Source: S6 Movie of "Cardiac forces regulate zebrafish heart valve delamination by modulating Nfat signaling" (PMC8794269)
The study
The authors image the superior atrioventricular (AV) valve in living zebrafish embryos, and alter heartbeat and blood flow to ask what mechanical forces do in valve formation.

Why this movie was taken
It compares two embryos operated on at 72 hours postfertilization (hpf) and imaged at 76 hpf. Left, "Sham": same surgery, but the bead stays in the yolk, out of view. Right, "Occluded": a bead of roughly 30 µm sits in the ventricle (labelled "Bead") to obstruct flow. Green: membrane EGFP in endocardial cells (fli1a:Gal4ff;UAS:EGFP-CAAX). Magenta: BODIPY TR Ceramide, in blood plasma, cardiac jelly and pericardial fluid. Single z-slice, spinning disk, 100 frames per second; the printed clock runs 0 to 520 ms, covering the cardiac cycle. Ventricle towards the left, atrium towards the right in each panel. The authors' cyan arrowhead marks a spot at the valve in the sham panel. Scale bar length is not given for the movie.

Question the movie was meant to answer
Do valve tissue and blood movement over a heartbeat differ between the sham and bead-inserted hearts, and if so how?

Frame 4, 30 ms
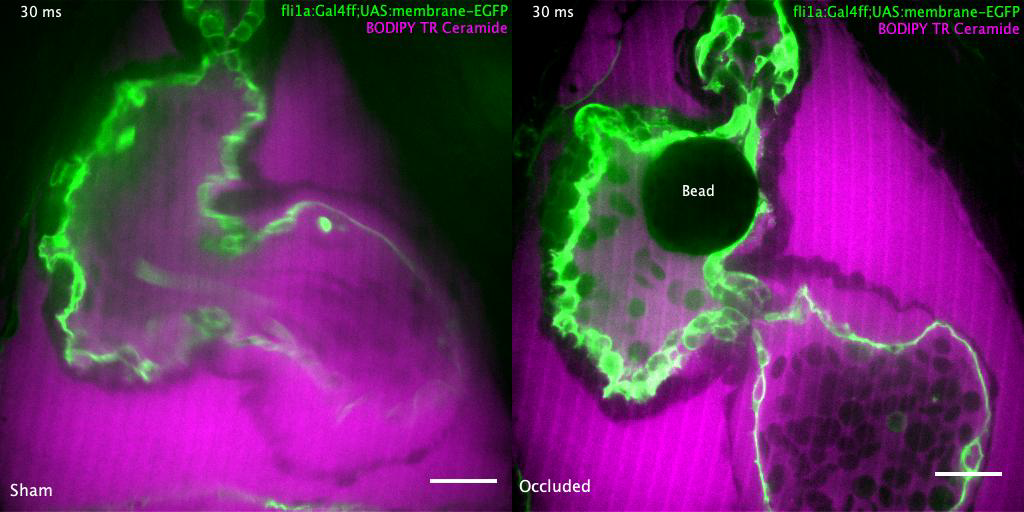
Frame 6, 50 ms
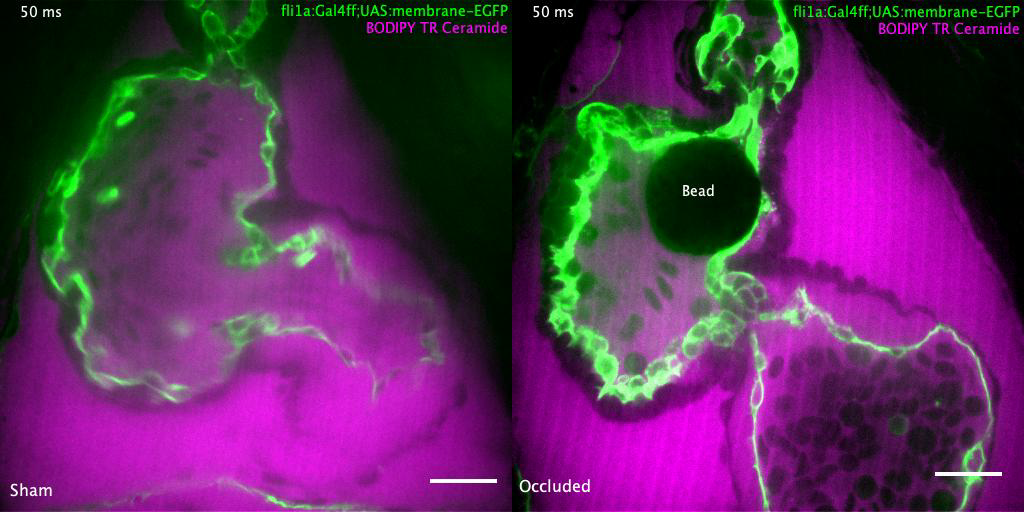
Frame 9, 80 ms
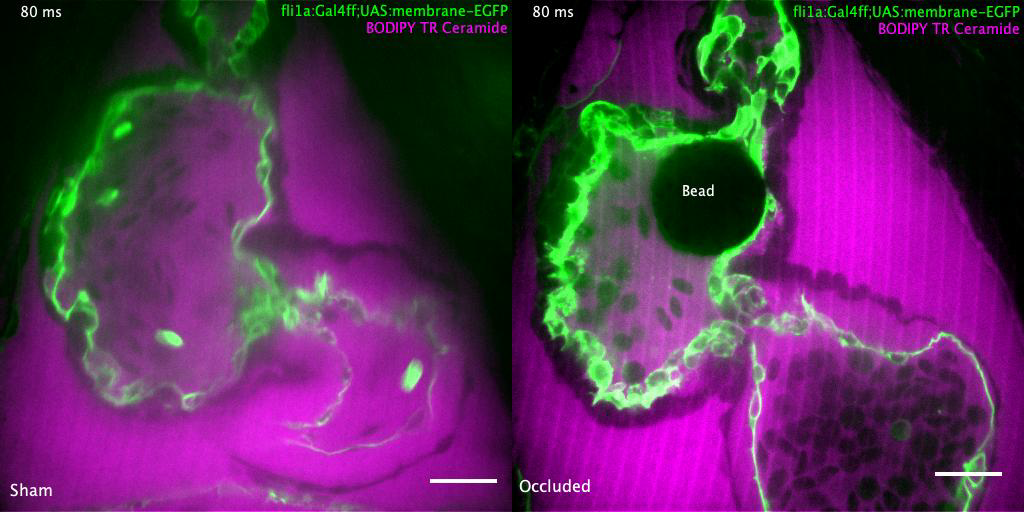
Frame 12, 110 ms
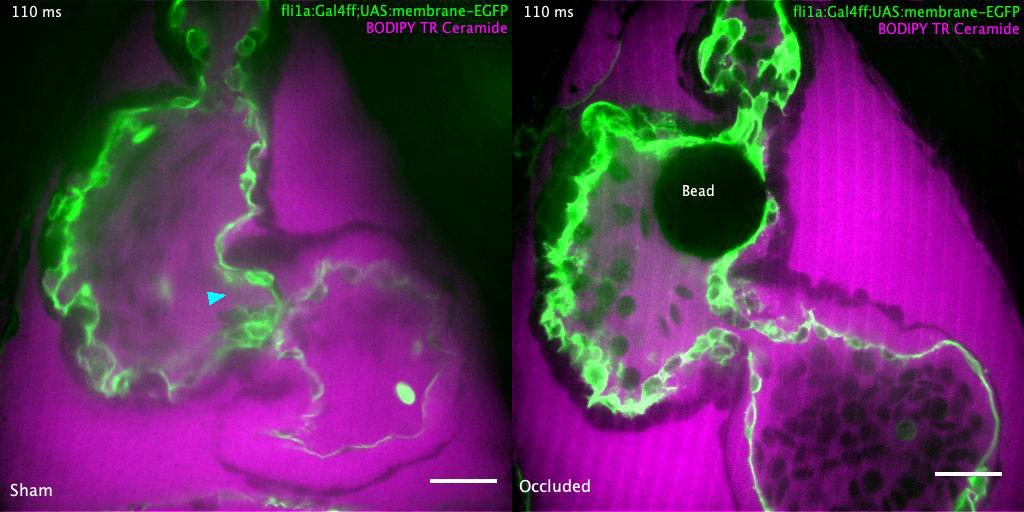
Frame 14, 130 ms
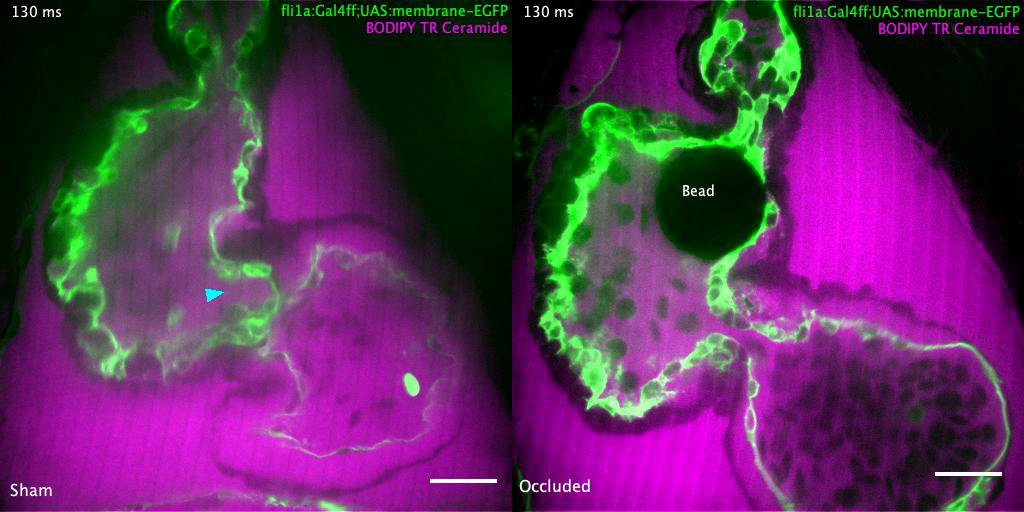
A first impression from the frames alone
The occluded ventricle widens before its canal visibly opens and stays cell-poor while the atrium is packed, so the obstructed heart may separate plasma from cells. Seen: the ventricular floor moves outward from about 30 to 80 ms and again from about 340 to 390 ms, while the valve walls are still in contact in this slice. After contraction the ventricle holds few, widely spaced blood cells in plasma, while the atrium stays densely packed. Established: narrow gaps can pass plasma more readily than cells. Inference: early refilling may come from plasma leaking through a cell-excluding gap at the canal or around the bead, or from return flow from the outflow tract. Either would give the two chambers different haematocrit and viscosity, so the bead would change blood composition as well as flow. Out-of-plane entry or a change in chamber shape could also explain the widening.

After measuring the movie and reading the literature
Blocked heart widens before its inlet visibly opens
In one slice through one bead-blocked zebrafish heart, the ventricle does about two thirds of its widening in each of two beats before its inlet looks open and without visible blood cells coming through that inlet, but the slice cannot show where the fluid comes from, and the ventricle later fills with cells, so a separation of plasma from cells is not shown.

Three tests this claim needs cannot be run on the movie: chamber volume, the canal outside the slice, and a plasma tracer. What follows is one occluded embryo, two beats, one slice.

The reader's main sight is real. The ventricular section grows from about 18,100 to 25,200 pixels, and 63-68% of that is complete when a gap first appears between the valve walls; the second beat gives 60-69%. In the sham the canal looks open as the ventricle widens, by eye only.

No cells are seen coming through the canal in this phase in either beat. A group beside the canal in the second beat looked like entry, and I first reported it so. Tracking backward shows otherwise: 7 of 7 cells, that group included, were already inside the ventricle.

The plasma-separation reading still fails. Lower and central cells move toward the canal and floor, the reverse of what fluid entering through a canal slit would do. And the ventricle does not stay cell-poor: its dark-cell fraction goes from about 0.25 to about 0.75 once atrial blood arrives, a density like that of the atrium. During contraction cells converge on the canal and the count falls from 34 to 19 while the walls touch in the picture. The likely inference is a canal open out of plane. The paper plots such reversing flow and says the bead was meant to raise it.

Where does the early widening come from? The bead, a rigid ball, shrinks in section from 117.6 to 111.4 pixels as the ventricle widens, so tissue probably shifts through the plane by a few micrometres. Motion in the section spreads in both beats. That favours entry from depth, about 45%. Return of fluid from the bead or outflow side, about 30%, also fits: most tracked central cells move away from the bead, though one upper cell in the first beat does not, and no flow past the bead is visible. A change of shape at constant volume stays possible, about 15%. Against entry from an out-of-plane canal: no cell is seen arriving from there.

Reflux at the canal and from the bulbus is known in young fish hearts. What is left is a measured timing and an alternating cell density in one embryo. The widening before visible opening is shown in this slice; its cause, and any lasting difference in blood composition, is not. Volumetric imaging with labelled cells and a plasma tracer would decide.

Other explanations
A. Plasma leaks through a cell-excluding slit at the canal in this slice (about 4%). For: widening without visible cell entry. Against: the three tracked beat-1 mid-chamber cells move toward the floor/canal in frames 5-9 (e.g. (666,275) to (681,303)), and in beat 2 cells such as (695,297) to (707,323), frames 36-41, do the same; inflow should push them away.
B. Return of cell-poor fluid from the outflow or around the bead (about 30%). For: lower and central cells move away from the bead side in both beats; in beat 2 an upper cell joins, (619,246) moving (+20,+12); bulbus-to-ventricle reflux is known in medaka. Against: in beat 1 an upper cell moves up and right, (610,223) by (+12,-9); no gap or flow past the bead is seen and the bulbus barely changes, but small flows could be missed.
C. Change of shape at constant volume (about 15%). For: strongly uneven wall motion, floor 12 px and left wall 5 px in frames 4-9; no visible entry in either beat. Against: would need matching narrowing in depth, untested.
D. Measurement artefact (about 3%). Against: two beats, three settings. The remaining few percent is for combinations.

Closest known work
Nearest: PMC8794269 (opened: passages and S9 Fig), same experiment and reversing flow at the canal. What is left as new: about two thirds of slice widening precedes visible opening, and cell density in the slice alternates each beat; one embryo. PMC11346936 (passages opened): medaka micro-PIV, reflux at the canal and from bulbus to ventricle, and ventricular expansion contributing to filling; no obstruction or cell partitioning. PMC2773122 (passages opened): reversing flow between zebrafish chambers, altered by haematocrit; no bead. Abstract/opening only: PMC6831700 (valve damage raises reflux), PMC10721208 and PMC11480766 (cell-plasma partitioning in small vessels or channels). Nine literature searches gave no chamber haematocrit study after embryonic heart obstruction.

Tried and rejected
My own first claim, that whole cells enter past the apparently closed canal in beat 2: rejected, 7 of 7 trace back inside the ventricle. Bead circle fit: too noisy, replaced by thresholded area; green-channel diameters discarded because of the bright wall. Automatic canal gap: unreliable. First cell-fraction rule overestimates sparse frames, replaced in a check. Bulbus intensity as a sign of reflux: no usable signal. Sham widening against canal opening was judged by eye only.

